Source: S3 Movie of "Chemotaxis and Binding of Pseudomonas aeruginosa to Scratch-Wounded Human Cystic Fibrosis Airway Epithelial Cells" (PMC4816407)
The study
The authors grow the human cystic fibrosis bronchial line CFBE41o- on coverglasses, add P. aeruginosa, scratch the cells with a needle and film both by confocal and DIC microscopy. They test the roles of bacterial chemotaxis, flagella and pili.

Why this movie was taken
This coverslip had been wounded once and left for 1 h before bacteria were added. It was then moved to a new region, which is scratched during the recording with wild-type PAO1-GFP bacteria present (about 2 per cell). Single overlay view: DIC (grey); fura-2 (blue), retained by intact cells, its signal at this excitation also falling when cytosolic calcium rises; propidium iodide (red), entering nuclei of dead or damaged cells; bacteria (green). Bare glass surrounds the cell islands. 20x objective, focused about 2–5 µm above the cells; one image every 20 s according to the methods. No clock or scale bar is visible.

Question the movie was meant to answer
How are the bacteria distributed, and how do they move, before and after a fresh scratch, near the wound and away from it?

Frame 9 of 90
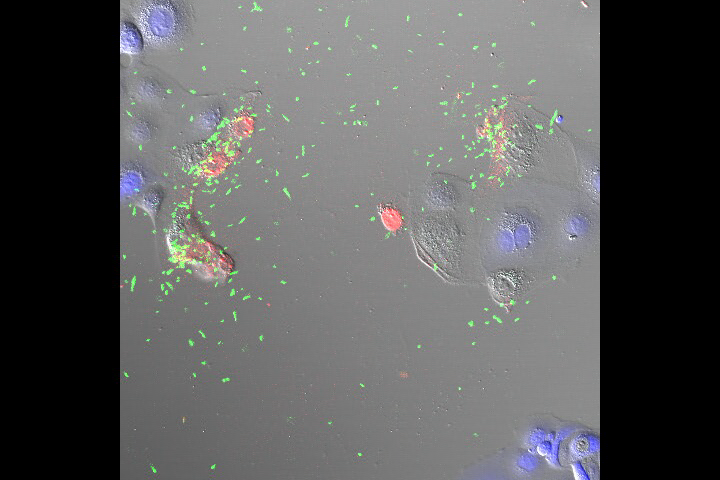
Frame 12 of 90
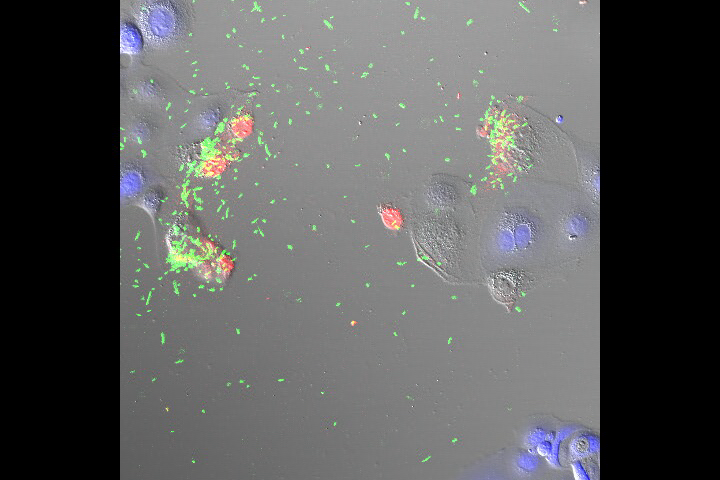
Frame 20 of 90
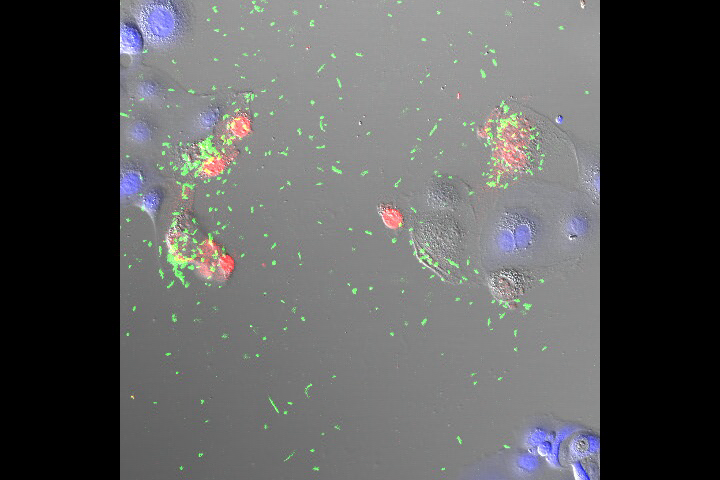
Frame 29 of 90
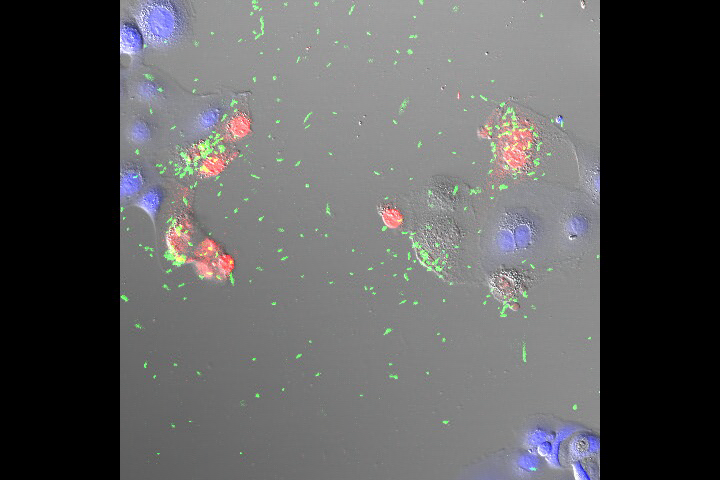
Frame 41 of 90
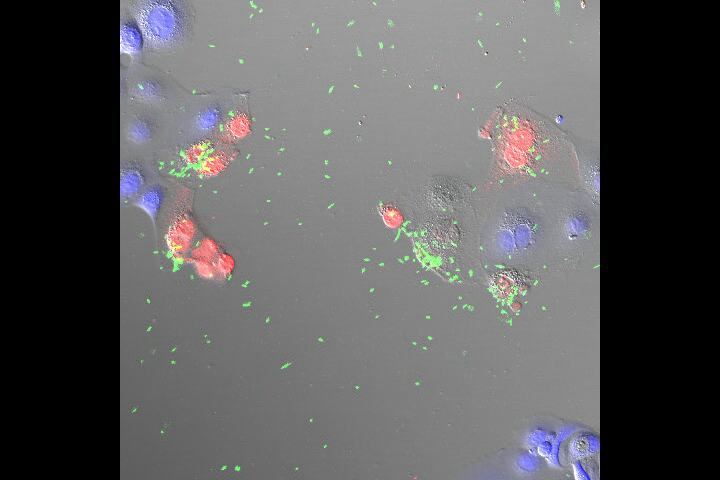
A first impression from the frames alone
Each crowd has a limited life, and foci shift from early-dying to later-failing cells while stain keeps deepening. Seen: the folded sheet and torn upper right cell are crowded in frames 9-23 and mostly bare by about frame 41, while their propidium signal strengthens. The large dim cell is then the main focus until about frame 69 and disperses as its own nuclei fill. Inference: crowd lifetime may report how long a leaking cell stays a source, so bacteria act as a live sensor of leakage while DNA staining records accumulated damage. Receptor adaptation, bacterial consumption of the attractant or loss below focus are alternatives.

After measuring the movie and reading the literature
Bacteria crowd wounded cells briefly, in two waves
In one scratch wound, swimming Pseudomonas crowded three heavily damaged sites within 3 minutes and thinned out while the dead-cell stain kept deepening, and two neighbouring cells that stained late drew their crowds only 11–18 minutes after the scratch, an order that a second wound did not repeat.

The strongest claim does not repeat. In S1, 0 of 6 tiles that stained late drew a late crowd; all were crowded at frames 19–22. The handover from early-dying to late-failing cells is therefore a description of one wound, S3.

Within S3 it is real. Of seven damaged sites, three were crowded within 3 minutes of the scratch: the folded sheet (26% cover, frame 14), the upper right torn cell (15%, frame 12) and the upper left cluster (25%, frame 14). All three fell below half by frame 33 while propidium rose. Two cells that stained late peaked later: the lower round cell at frame 40 and the large dim cell on a broad plateau from 44 to 65, with its maximum at 61. Both were crowded before half of their nuclear stain had arrived, and both thinned afterwards. A pale neighbour rises weakly at the end. Drift, repeats, threshold and red masking do not produce the early falls, and opposite trends in the same frames exclude bleaching or a general loss of response.

Some measurements cut against a tidy story. The upper left cluster keeps 8–9%, probably bound bacteria. The S4 right focus still holds 17% at the end, and one S1 tile never halves. The small rounded cell, red from frame 7, attracts few bacteria but reaches about 7% at the end, and its stain fades. The exact frame of the dim-cell maximum depends on how red pixels are treated. Tile timing of crowd and stain correlates in S3 (rho about 0.6, non-independent tiles) but not in S1.

The likeliest account is that each damaged cell is a finite source, with DNA staining outlasting release. Healed wounds and chemotaxis-null bacteria give no dense focus (0 of 2 movies). In the chemotaxis-null movie 4 of 23 nuclei stain late with no crowd, so crowding is not needed for late failure. Source competition, consumption by bacteria or local loss from focus may contribute. No attractant, z-stack or lysate test exists, so crowd lifetime as a sensor of leakage is untested. The dim cell's early loss of blue could be leakage or high calcium.

The paper already reports transient swarming to dying cells and explains it by release and equilibration of amino acids; Fig 2E plots falling green against rising red for the upper right cell. Related work covers dead-cell binding and decaying pulses. What remains new is the order of visits within one wound.

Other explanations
- Competition: late cells leaked steadily and became attractive as stronger sources faded; about 25%, may act together with depletion. For: the dim cell's torn edge gains slowly from frame 12. Against simple redistribution: whole-field cover halves, 2.7% to 1.35%, between frames 15 and 58.
- Bacterial consumption of attractant: about 10%; no test possible.
- Local loss from the focal plane: about 7% as main cause; no z-stack. Against: the halo round the upper right cell also shrinks, 2.4% to 0.6%. For: DIC sharpness falls from 40 to 31 at the intact right cell.
- Global adaptation, loss of motility or bleaching: about 3%. Against: simultaneous opposite trends; brightness of detected bacteria 77–84 after frame 9.
- The crowd kills the late cells: about 10%. For: crowd precedes nuclear PI and sits where blebs form (2 late cells). Against: in S8, 4 of 23 measured nuclei reached half PI only at frames 37–52 with no crowd; 3 of these had blue at background by frame 12. This shows a crowd is not required; it cannot exclude acceleration.
- Red hiding green: rejected for the two early sites tested; bacteria are still detected on red nuclei.
(Rivals overlap, so figures need not sum to one.)

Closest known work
Nearest, opened: PMC4816407 (source): same transient swarm and same finite-release explanation, pooling one circle per wound. Left as new: the two-wave order across cells inside S3 only.
PMC5158079 (opened, matched passages): P. aeruginosa binds apoptotic and necrotic cells; cites the source; does not cover departure or order in the passages read.
PMC12423644 (opened, matched passages): simulations in which bacteria accumulate on a chemical pulse and its decay inhibits accumulation; same principle, no host cells.
Not opened, abstracts only: PMC4102597 (Helicobacter chemotaxis to gastric injury); PMC3406100 (Salmonella near-surface target selection without chemotaxis).
Search limited to open-access titles and abstracts.

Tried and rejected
Rejected as causes: red masking, threshold choice, drift, repeated frames; global bleaching or adaptation. Failed: crowd timing following PI timing in S1. Not required: bacterial crowding for late PI entry, from S8. Not accepted: blue loss as proof of leakage, since high calcium also dims fura-2 at 405 nm. Corrected from the first draft: the small rounded cell reaches about 7% at the end; the three S8 late nuclei with blue at background have PI half-times of 37, 45 and 47, and a fourth (52) kept a little blue. Caveat: the S8 strain carries a different dye and its detection limit was not calibrated.

